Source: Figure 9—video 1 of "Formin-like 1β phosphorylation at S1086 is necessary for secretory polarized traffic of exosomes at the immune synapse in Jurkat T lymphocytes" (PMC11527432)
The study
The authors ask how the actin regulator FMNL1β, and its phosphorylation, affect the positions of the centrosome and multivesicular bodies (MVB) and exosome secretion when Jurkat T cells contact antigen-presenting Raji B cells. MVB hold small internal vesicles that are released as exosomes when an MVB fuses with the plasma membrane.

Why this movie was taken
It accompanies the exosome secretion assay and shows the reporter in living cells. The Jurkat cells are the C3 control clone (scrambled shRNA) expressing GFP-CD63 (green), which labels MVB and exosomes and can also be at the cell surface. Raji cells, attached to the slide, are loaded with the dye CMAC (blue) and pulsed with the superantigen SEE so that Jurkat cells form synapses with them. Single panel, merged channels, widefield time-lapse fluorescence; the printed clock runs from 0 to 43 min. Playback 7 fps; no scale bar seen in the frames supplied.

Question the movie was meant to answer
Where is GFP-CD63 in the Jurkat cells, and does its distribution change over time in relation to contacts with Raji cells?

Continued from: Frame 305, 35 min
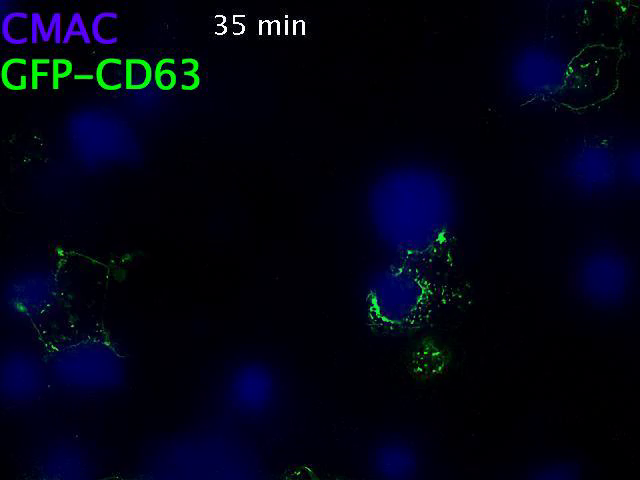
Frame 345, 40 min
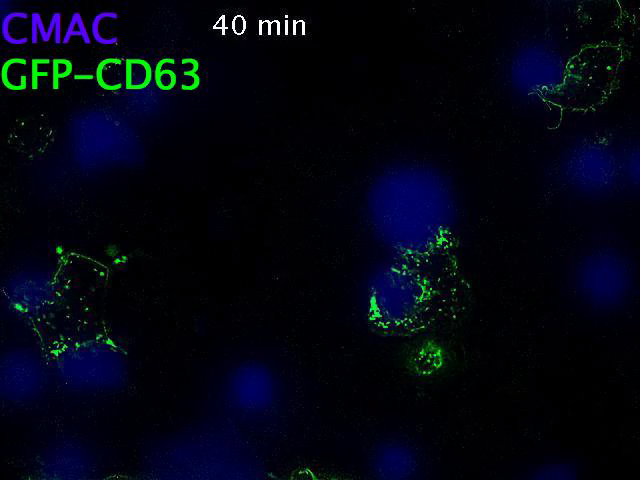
The established synapse keeps a partly polarized MVB pool at its first Raji partner. From 35 to 38 min its CD63 band looks like a fine line along the concave interface with puncta fanned just behind it, and it holds a steady fifth or slightly more of the cell's signal. At 39 min puncta fill the body and patches overlie the Raji flanks. Signal nearly doubles in both spread cells at that step and background noise rises too, while the strongly expressing cell turns from a clean ring into a filled outline. Brighter recording or display and a shift away from mid-cell together explain this better than MVB dispersal. CD63 stays dense at the lower sheet's tip throughout.

The second Jurkat cell's CD63-rich corners hold across the same step, and puncta remain spread between them, without convergence. The round body beside it moves over half a cell diameter between 39 and 40 min, from below the corner to the other side. Such jumps fit a loosely caught or floating fragment better than a part of the cell. The third cell keeps its Raji contact, with CD63 puncta just behind it, and shows a curved process, probably a filopodium or retraction fibre. No secretion is resolved.

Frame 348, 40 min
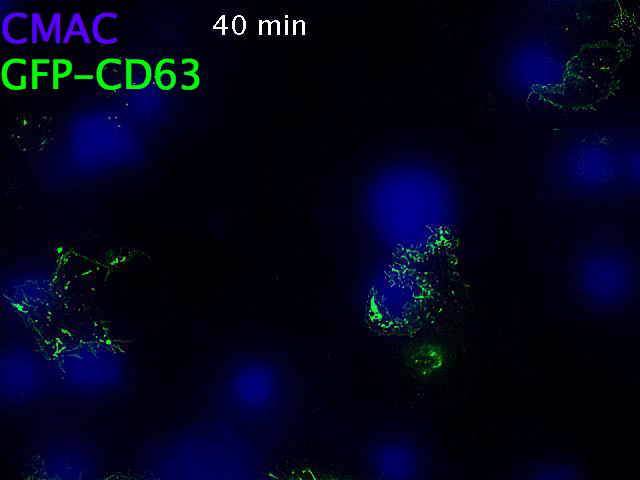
The synapsed Jurkat cells hold their contacts, and their attached surfaces again show a fringe of fine CD63-bearing processes. In the established conjugate these line the edge facing both Raji partners, and in the second cell they radiate from its corners. They appear in all spread cells within one clock minute, as the strongly expressing cell shrinks and dims, so the view has probably returned to the outer or slide-facing surface seen at 22 min. Their recurrence supports lasting filopodia or retraction fibres rather than a burst of actin growth.

The established cell's central CD63 group loosens but stays beside the first Raji cell, which does not show MVB dispersal or fusion. CD63 remains dense at its lower sheet's tip at this depth too, so that accumulation extends through some height.

The round body dims where it lay beside the second cell's corner and is partly covered by that cell's fringed, fibre-bearing edge. It probably drops out of focus with the rest of mid-cell rather than breaking up. The third cell's curved process is mostly lost, through focus or retraction.

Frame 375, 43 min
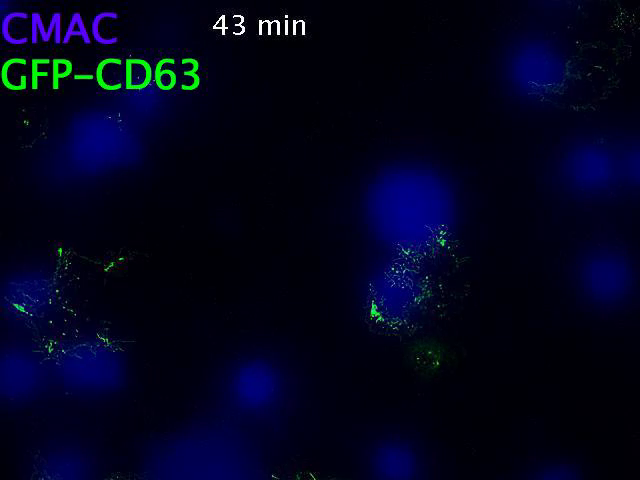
The synapsed Jurkat cells end the movie still attached, with the fringe on their outer or slide-facing surface nearly unchanged. Signal falls mostly by 41–42 min and then steadies: the third cell's outline breaks into fine fibres and the strongly expressing cell becomes a few puncta in haze. A further focal shift explains this better than CD63 loss, although bleaching may add to it.

The established conjugate's central CD63 group thins to small puncta beside the first Raji cell in the same step, so neither MVB dispersal nor fusion follows. CD63 stays dense at its lower sheet's tip. The second cell keeps its CD63-rich corners, with separate puncta between them and no convergence.

Over 43 min, then, MVB polarization was lasting only in the established conjugate, and less compact later. The second cell spread within minutes of contact but brought its MVB up to the interface only at about 13–16 min, after which they were not seen gathered there. In this movie membrane spreading therefore precedes MVB polarization by about ten minutes and does not guarantee that it lasts or stays in view. Exosome release itself was not resolved.

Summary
Jurkat T cells contact SEE-pulsed Raji B cells through their T-cell receptors. In such synapses, other work shows that actin spreads the T cell while the centrosome brings MVB to the contact. GFP-CD63 shows MVB and plasma membrane here; actin and the centrosome are unlabelled. At 0 min one Jurkat cell already had its MVB packed against its Raji partner. By 9 min it cupped that cell and touched a second Raji cell, with CD63 still at the centre of the first interface. From 17 min many puncta also lay behind the interface, partly because the focal plane moved. A second Jurkat cell, round at 0 min, began its contact by 2 min and had a broad synapse by 7 min. Its main MVB group, then about two fifths of a cell diameter behind the contact, came within about a tenth to a sixth of a diameter at 13–16 min, and was not seen gathered there after the focus changed at 17 min. A third was attached by 17 min, and a faint fourth held a CD63 cluster at its Raji cell from then. After 22 min and again after 40 min, fine CD63-bearing processes came into view around the spread cells. The three main contacts persisted to 43 min.

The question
The movie answers this partly. GFP-CD63 lies in intracellular puncta, probably mostly MVB, and along the plasma membrane, including sheets over Raji cells (0 and 9 min). Its distribution changes with contact: membrane spreads first, and MVB follow. The established conjugate has a compact cluster at the interface at 0 min, then a CD63 line with scattered puncta behind it at 17 and 32 min. The second cell shows the order directly, with spreading by 2–7 min and its MVB at the contact about ten minutes after touching. This agrees with earlier work on the same control clone, in which CD63 vesicles progressively accumulated near the synapse and 50–75% of control-clone synapses had polarized MVB or centrosome at 1–2 h [PMC6499072]. Focal and brightness changes prevent firm conclusions about later MVB dispersal. The first cell's polarization preceded filming, and exosome release is not resolved.

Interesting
1. CD63 is dense at the tip of the established cell's lower sheet at 9–11 min and again from 17 to 43 min, but only a thin line or haze marks it in mid-cell sections at 12–16 min. It is therefore probably concentrated away from mid-cell, as trapped vesicles or folded membrane. Its recurrence is fairly certain, its nature is not. A membrane dye and pH-sensitive CD63 in 3D would separate folds, vesicles and fusion.

2. The second Jurkat cell's MVB reach its first contact by 13–16 min but are spread or peripheral in later views, when its lobe lies along another Raji cell. Competing contacts might pull the polarity cue apart, but the established cell also touches two partners and keeps a central pool, and the focus change at 17 min alone could hide the group. Confidence is low. Labelling the centrosome in cells given one or two partners, with 3D stacks, would test this.

3. A round CD63-bearing body, about a quarter of a cell wide, is seen from 9 min nearly a cell diameter from the second cell. It drifts to that cell's side by about 16–17 min, then jitters there and crosses the corner at 40 min. This favours a free fragment over a bleb, with moderate confidence, since it leaves focus at times. Its origin is unknown; membrane, DNA and annexin V labels with faster 3D imaging would help.

